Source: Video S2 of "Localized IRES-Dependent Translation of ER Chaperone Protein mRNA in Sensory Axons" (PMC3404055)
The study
The authors transfect dissociated dorsal root ganglion neurons from adult rats with two-reporter (bicistronic) constructs, then use fluorescence recovery after photobleaching (FRAP) in the distal axon to ask how mRNAs are translated there.

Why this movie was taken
It is the drug-treated partner of an untreated FRAP movie. The neuron carries pmCherry-myr 5′Cal-eGFP-myr 3′Cal: the mCherry comes first, the calreticulin 5′UTR lies between the two reporters, and the calreticulin 3′UTR targets the mRNA to axons. The myristoylated reporters are diffusion-limited. The culture was pretreated with 150 µM anisomycin, a protein synthesis inhibitor, for 30 min before bleaching. Live confocal imaging at 37°C; only mCherry is shown, as a colour spectrum of intensity with white the brightest. The white box marks the photobleached region; the arrow marks the terminal axon region that was measured. One panel, 1 frame per min, with 2 min recorded before bleaching; the printed clock runs from 0 to 32 min, although the caption gives 30 min in total. Scale bar 50 µm.

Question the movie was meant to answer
How does mCherry fluorescence in the distal axon change over time after photobleaching when protein synthesis is inhibited?

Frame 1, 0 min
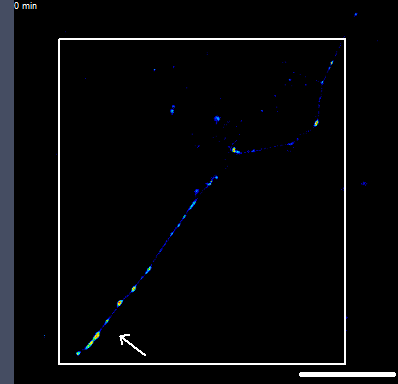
The axon of an adult rat sensory neuron runs through the bleach box for roughly 200 µm to its terminal near the arrow, and its cell body is out of view. The neuron transcribes one mRNA encoding two reporters, and the calreticulin 3′UTR sends that mRNA into the axon. Ribosomes there should make mCherry from the first reading frame, probably by cap-dependent initiation, while the calreticulin 5′UTR is being tested for driving eGFP internally. Myristoylation tethers mCherry to membrane, so diffusion from outside the box should need many hours to reach the terminal. Recovery within 30 min would therefore point to local synthesis, although motor-driven transport of labelled membrane could also deliver some.

Anisomycin blocks peptide bond formation on the ribosome and has already acted for 30 min. If recovery depends on translation, the terminal should stay dark after bleaching, apart from any mCherry made earlier whose chromophore matures late.

At present, before the bleach, the axon still holds mCherry made earlier. It is strongest in the terminal segment and in bead-like swellings, probably varicosities where membrane is concentrated, with thin, dim shaft between them. The inhibitor has evidently not emptied the axon of existing reporter.

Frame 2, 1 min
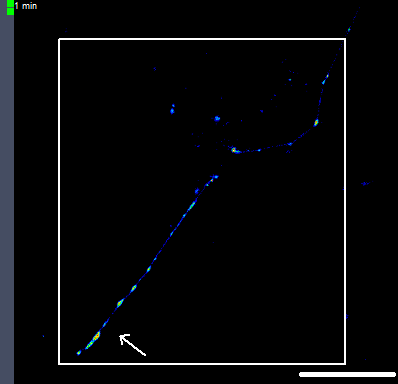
The axon is still in its pre-bleach baseline, and the terminal's mCherry is about as strong as a minute ago. Its large varicosities also stay in place, as expected for reporter held in stable membrane.

Some smaller mCherry puncta seem to be on the move, two of them toward the terminal. In the proximal axon, a bright punctum inside the box now sits about 8 µm closer to the terminal, and upstream of the box another lies about 8 µm along the axon from where one sat at 0 min, if each is the same punctum. A fainter spot along the middle stretch may have shifted a few micrometres back toward the cell body. A net rate near 0.1 µm/s would suit vesicles carried by kinesin or dynein with pauses, though one frame per minute cannot confirm identity, and focus could make a spot appear.

If these are carriers, anisomycin has left transport running. Older mCherry could then still enter the box after bleaching, probably as discrete puncta arriving from the proximal side, whereas local synthesis could brighten the terminal without such arrivals.

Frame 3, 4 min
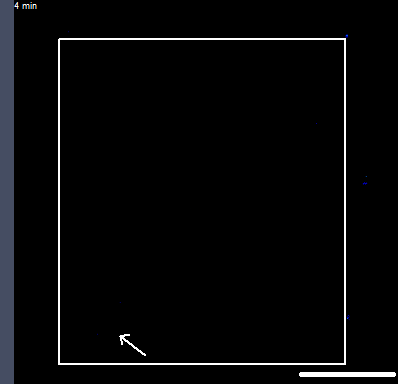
The bleaching laser has destroyed the mCherry chromophores along the boxed axon, so it has lost its optical signal but probably not its structure, mRNA or ribosomes. The shaft and varicosities are dark to the terminal, while spots outside the box persist, so this is local bleaching rather than lost focus.

Three barely detectable specks remain where large varicosities sat, one in the proximal bend and two near the terminal. They are best read as unbleached mCherry in the brightest membrane, and they set the floor for judging recovery.

Just upstream of the box, a punctum lies on the axon's path about 3 to 4 µm nearer the edge than the one seen at 1 min. If it is the same carrier, it is a possible source of older mCherry. No signal has spread inward from that edge, as expected for tethered reporter, and the terminal shows no clear refilling, though it is too early to credit anisomycin.

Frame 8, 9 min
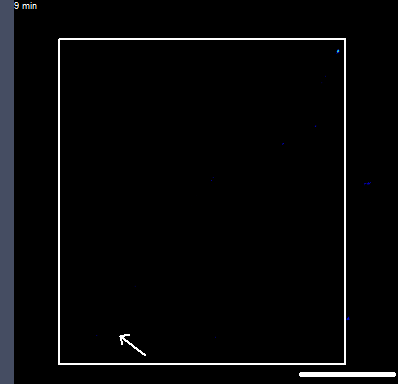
The axon is carrying older mCherry into the bleached segment, most likely on membrane vesicles pulled by kinesin, while the terminal does not refill. The punctum waiting at the proximal edge stayed there until 6 min with a second one behind it. By 8 min a brighter punctum was inside, and it has since advanced about 4 µm. Spots off the axon kept their places, so this is not drift. A fainter spot may be a faster carrier, covering roughly 25 µm per minute (about 0.4 µm/s) from 7 to 9 min, if it is the same one each time. Its pace supports transport surviving anisomycin, which blocks ribosomes rather than motors.

The entering mCherry stays punctate, with no smooth spread from the edge, as expected for membrane-tethered reporter. The proximal-bend varicosity still glows faintly. Near the arrow one faint speck holds its place in an old varicosity from 4 to 9 min without brightening, so it is probably residual mCherry. This is consistent with blocked local synthesis, though seven minutes or less after bleaching may be too soon for chromophore maturation to reveal it.

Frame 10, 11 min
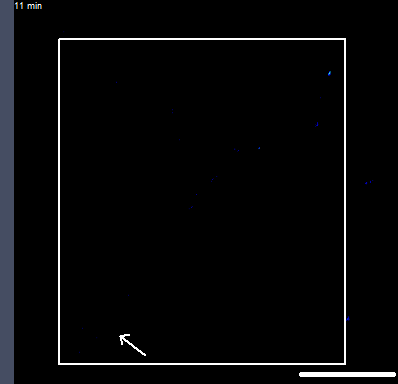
The axon keeps delivering older mCherry, and its bright carrier now shows the stop-and-go motion typical of motor-driven vesicles. The punctum crept about 2 µm in the first minute, then ran about 10 µm toward the proximal bend in the second (about 0.17 µm/s), holding together as one compact spot. Diffusion would not shift a single spot this way, so transport by motors, probably kinesin, is the best reading.

Ahead of it, two faint spots just beyond the bend held their places from 10 to 11 min. The faster carrier may have become one of them, which would mean it has paused. More faint spots have come up along the mid-axon, where almost nothing was detectable soon after the bleach. They could be delivered membrane that has docked or old reporter rising past the detection limit; late-maturing mCherry cannot be excluded.

The terminal has not refilled. Its most constant speck still marks the same old varicosity beside the arrow and is no brighter at 11 min, so it is residual reporter. Nine minutes or less after bleaching, this still fits blocked local synthesis, with transport too sparse so far to compensate.

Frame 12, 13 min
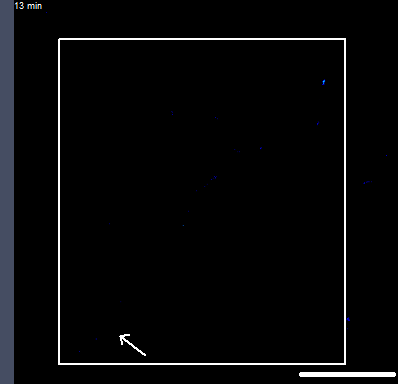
The axon is still moving older mCherry toward its terminal in steps. The bright carrier advanced about 5 µm in the first minute, then less than 1 µm in the second, and now sits well short of the proximal bend. A run followed by a stall suits a kinesin-driven vesicle that pauses or is briefly tethered.

Past the bend, the faint spots stay fixed, so this mCherry is probably held in docked or resident membrane. The mid-axon as a whole now holds a small but repeated signal, roughly 2 to 3% of its pre-bleach level, in places where old varicosities sat. Membrane delivery or late chromophore maturation could supply it. One spot there that barely moved from 11 to 12 min may have jumped about 12 µm distally (roughly 0.2 µm/s), but a newly visible spot would look the same.

Two terminal specks recur in the same places at 11, 12 and 13 min, as residual mCherry in varicosities would. They have not clearly brightened. Up to 11 min after bleaching, the terminal therefore shows no clear recovery, consistent with anisomycin blocking local synthesis while transport continues.

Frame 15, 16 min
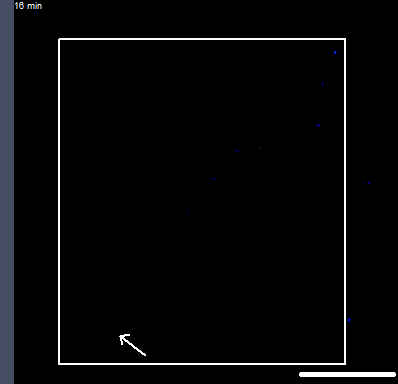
The axon's traffic now appears to run in both directions. After stalling, the bright carrier backed up about 3 µm toward the cell body in the first minute, leaving a fainter punctum a few micrometres distal to it. By 16 min that fainter spot is still in place, and a bright punctum lies about 15 µm nearer the box's proximal edge than the carrier at 15 min. If it is the same one, it ran retrograde at about 0.25 µm/s, a pace suited to dynein, and some of its membrane may have separated and stayed behind. A new carrier entering as the old one dimmed would look similar.

The bend and mid-axon spots mostly hold their places, as docked or resident membrane would. The possible 12 µm jump noted at 13 min gains no support, because that spot did not persist.

The terminal's two specks have faded below detection, and only very faint specks remain just upstream. Up to 14 min after bleaching, there is still no refilling, consistent with blocked synthesis, and reversals make transport a poor substitute.

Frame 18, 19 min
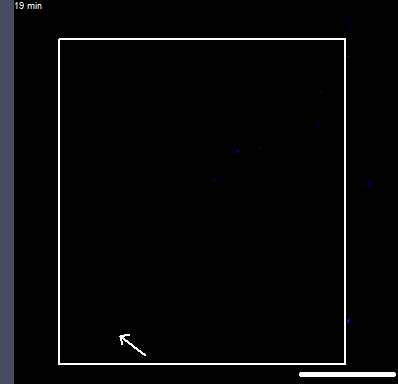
The axon has probably sent its brightest carrier back toward the cell body, so that older mCherry is lost to the terminal. The punctum near the proximal edge reached or left the box margin within a minute; by 18 min one on the axon's path lay about 15 µm upstream, and it stayed there at 19 min. If it is the same one, it continued retrograde, probably on dynein, then paused. The fainter punctum left behind crept about 4 µm distally in 3 min (roughly 0.02 µm/s), too slow for an uninterrupted kinesin run and more like a vesicle mostly tethered or stalled.

The bend and mid-axon spots keep their places, but the mid-axon has slowly gained mCherry: its signal averages about 4% of the pre-bleach level, against almost none soon after the bleach. Fixed spots that brighten suggest old varicosities receiving membrane too dim to follow, or reporter made earlier whose chromophores are still maturing.

Around and beyond the arrow, the terminal again shows specks at the detection limit, some recurring. The earlier fading was therefore not a lasting loss, but neither is this clear refilling. Up to 17 min after bleaching, the lack of recovery at the terminal still fits blocked local synthesis; the untreated partner is needed to attribute it to anisomycin.

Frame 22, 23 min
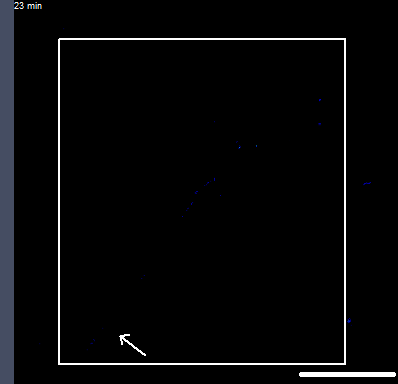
The axon is still carrying a little older mCherry distally, but too slowly to restock its terminal. The fainter punctum left behind in the proximal axon crept about 4 µm toward the bend in 4 min, close to the same 0.02 µm/s as before. It advances a little in most minutes, so it is probably a vesicle moved in short, frequently interrupted steps, though one frame per minute cannot resolve these. The likely retrograde carrier upstream disappeared after 19 min, so it probably moved on or left focus.

Beyond the bend, the more proximal of the two spots edged about 2 µm toward its neighbour, so its membrane is not completely fixed. Their brightening at 23 min follows a dim frame and looks like flicker rather than new protein. Farther on, the mid-axon specks outline old varicosities and, averaged over these minutes, are slightly stronger than at 17 to 19 min, near 4 to 5% of the pre-bleach level.

The terminal also shows more specks on the axon's course than just after the bleach, but they amount to only about 1% of its former signal. In other work, mCherry matured with a half-time of about 52 min in budding yeast (PMC8938947); it may be faster in these warmer neurons, but slow maturation remains a possible reason why any new protein stays dark. Blocked local synthesis still fits well.

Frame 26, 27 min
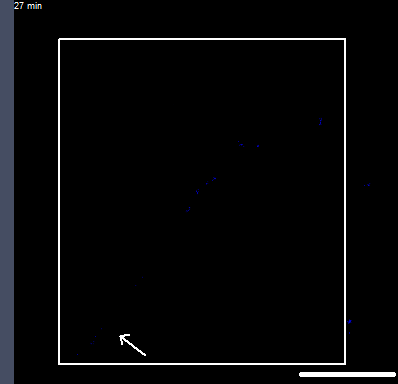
The axon is probably bringing older mCherry membrane to its proximal-bend varicosity, without restocking its terminal. The creeping punctum of the proximal axon seems to advance about 10 µm from 23 to 26 min (roughly 0.05 µm/s), ending beside the signal that has marked this varicosity since the bleach. There an elongated signal about 3 µm long persists at 27 min. Slow kinesin-driven transport with pauses into a stalled site would explain this, but the two may only lie side by side rather than fuse. A faint spot back near the starting place at 25 min leaves flicker of a stationary punctum as an alternative.

The pair beyond the bend dims, then brightens again by 27 min without moving on, which supports flicker for its brightening at 23 min. The mid-axon clusters hold their places yet keep gaining, now near 6% of their pre-bleach signal. Delivered membrane or late maturation fits fixed, brightening varicosities; leftover translation cannot be excluded.

Specks recur along the terminal in all four minutes, at about 1.3% of its former signal. Bleached mCherry puncta lying off the axon have regained about as little, so this needs no local protein synthesis. Blocked synthesis remains the best fit for a terminal this dark 25 min after bleaching.

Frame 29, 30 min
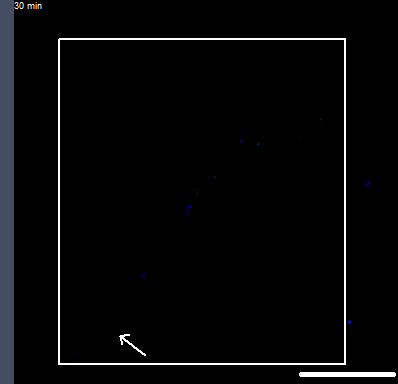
The axon still holds small membrane cargoes of older mCherry around its proximal-bend varicosity, but whether the creeping punctum merged there is unsettled. Their elongated signal breaks into separate specks strung over about 14 µm of the axon leading into the bend at 29 min, then contracts to one small spot at the varicosity at 30 min. Brief motor-driven excursions could do this, as could threshold flicker along one stretch of axon.

About 14 µm past this varicosity, a faint spot recurs in place from 28 to 30 min. It may be a carrier that ran on and docked, but residual mCherry in an old, smaller varicosity fits equally well. The pair beyond it brightens only after dimming.

The mid-axon clusters remain in place and are as strong as at any time since the bleach, about 7% of their former signal. Upstream of the arrow, an old varicosity has become slightly clearer at 29 and 30 min, a gain of a few per cent at most. The terminal itself falls back below 1% by 29 and 30 min, 28 min or less after bleaching. Signal is thus returning mainly in the more proximal part of the bleached axon, as expected if older membrane is fed in from upstream; the terminal's darkness is still consistent with anisomycin blocking local synthesis.

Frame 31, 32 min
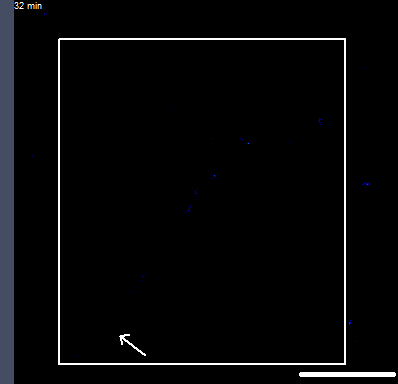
The axon ends the recording still moving old mCherry in its proximal part, while its terminal stays unrestored 30 min or less after bleaching. Beyond the bend, the more proximal spot of the pair advances about 4 µm toward its neighbour in the first minute (0.07 µm/s) and about 1 µm in the second, at least halving the gap while the neighbour and off-axon spots stay put. This looks like a mostly paused vesicle making a short kinesin-driven step, rather than membrane fixed in the shaft. The faint spot past the bend varicosity is absent at 31 min; one about 6 µm farther on at 32 min could be it or flicker.

The mid-axon clusters keep their small gain, around 6% of their pre-bleach signal, and the old varicosity upstream of the arrow stays slightly brighter than before 29 min. The terminal keeps only specks, below 1%. Return is therefore strongest upstream and weakest at the tip, a pattern that suits sparse membrane transport better than evenly spread late maturation, although neither is measured directly.

Blocked local synthesis fits the dark terminal best, with residual transport too sparse to compensate. In the untreated partner axon, terminal mCherry climbed steadily to roughly a fifth of its pre-bleach signal over a similar time, so mCherry can be seen to return within half an hour when ribosomes work. With one axon of each kind, the size of the difference is only indicative.

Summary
The rat sensory neuron sends reporter mRNA into its axon, where ribosomes should make membrane-tethered mCherry. Anisomycin blocks peptide bond formation, so the axon should have little beyond existing protein. At 0–1 min, mCherry made earlier still filled the terminal and varicosities. By 4 min, bleaching had removed nearly all signal inside the box, while spots outside persisted.

Afterwards mCherry entered as discrete puncta, with no smooth spread from the proximal edge. A bright punctum was inside by 8 min, ran about 10 µm from 10 to 11 min, then stalled. From 15 to 18 min it probably returned toward the cell body, perhaps on dynein. A fainter punctum left behind crept about 17 µm from 14 to 25 min, apparently reaching the proximal-bend varicosity. One beyond the bend stepped distally from 30 to 31 min.

The mid-axon, almost blank at 4–9 min, slowly regained about 6–7% of its pre-bleach signal by 28–32 min, in old varicosities. The terminal reached only about 1% and ended lower.

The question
With protein synthesis inhibited, terminal mCherry falls sharply on bleaching and shows no meaningful recovery during the next 30 min. It rises from about 0.2% of baseline to about 1.3% at 24–27 min and is below 1% at the end. Bleached puncta off the axon regain about as much, so this needs no local synthesis. In the untreated partner, the terminal climbs steadily from about 3% to 19%.

The movie answers clearly how the signal changes at this axon's terminal, within a display that hides weak, diffuse signal and so makes these percentages approximate. It only partly answers why. The pair of movies supports blocked synthesis as the cause, but each shows one axon, and the bleach was deeper here.

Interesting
1. The axon's puncta moved in runs and pauses, probably in both directions. Motor transport of membrane-bound reporter seems to survive anisomycin. I am fairly confident of transport, less so of reversal. Imaging every second, with kinesin or dynein inhibition, would test it.

2. Signal returned most in the mid-axon, less just upstream of the arrow and least at the terminal. That gradient would suit older membrane fed in from upstream. Residual translation is possible, and so is late maturation: mCherry's half-time was about 52 min in yeast (PMC8938947), so a 30 min pretreatment may leave an immature pool. Unbleached spots outside the box rose by under a fifth, so focus alone is an unlikely cause. I am fairly confident of the rise, not of its source. Raw intensities from many axons, a second inhibitor and a blocked-transport control would separate these.

3. The axon may have remodelled between the bend and mid-axon. From about 19 min, a spot there moved gradually about 6 µm to one side of the original shaft, while the mid-axon clusters and off-axon spots scarcely moved. The shift is away from the straight line between its neighbours, so simple tension is an unlikely cause; loosened adhesion or movement along a faint side process could explain it. Confidence is low to moderate. A membrane dye or transmitted light would show whether the shaft moved.

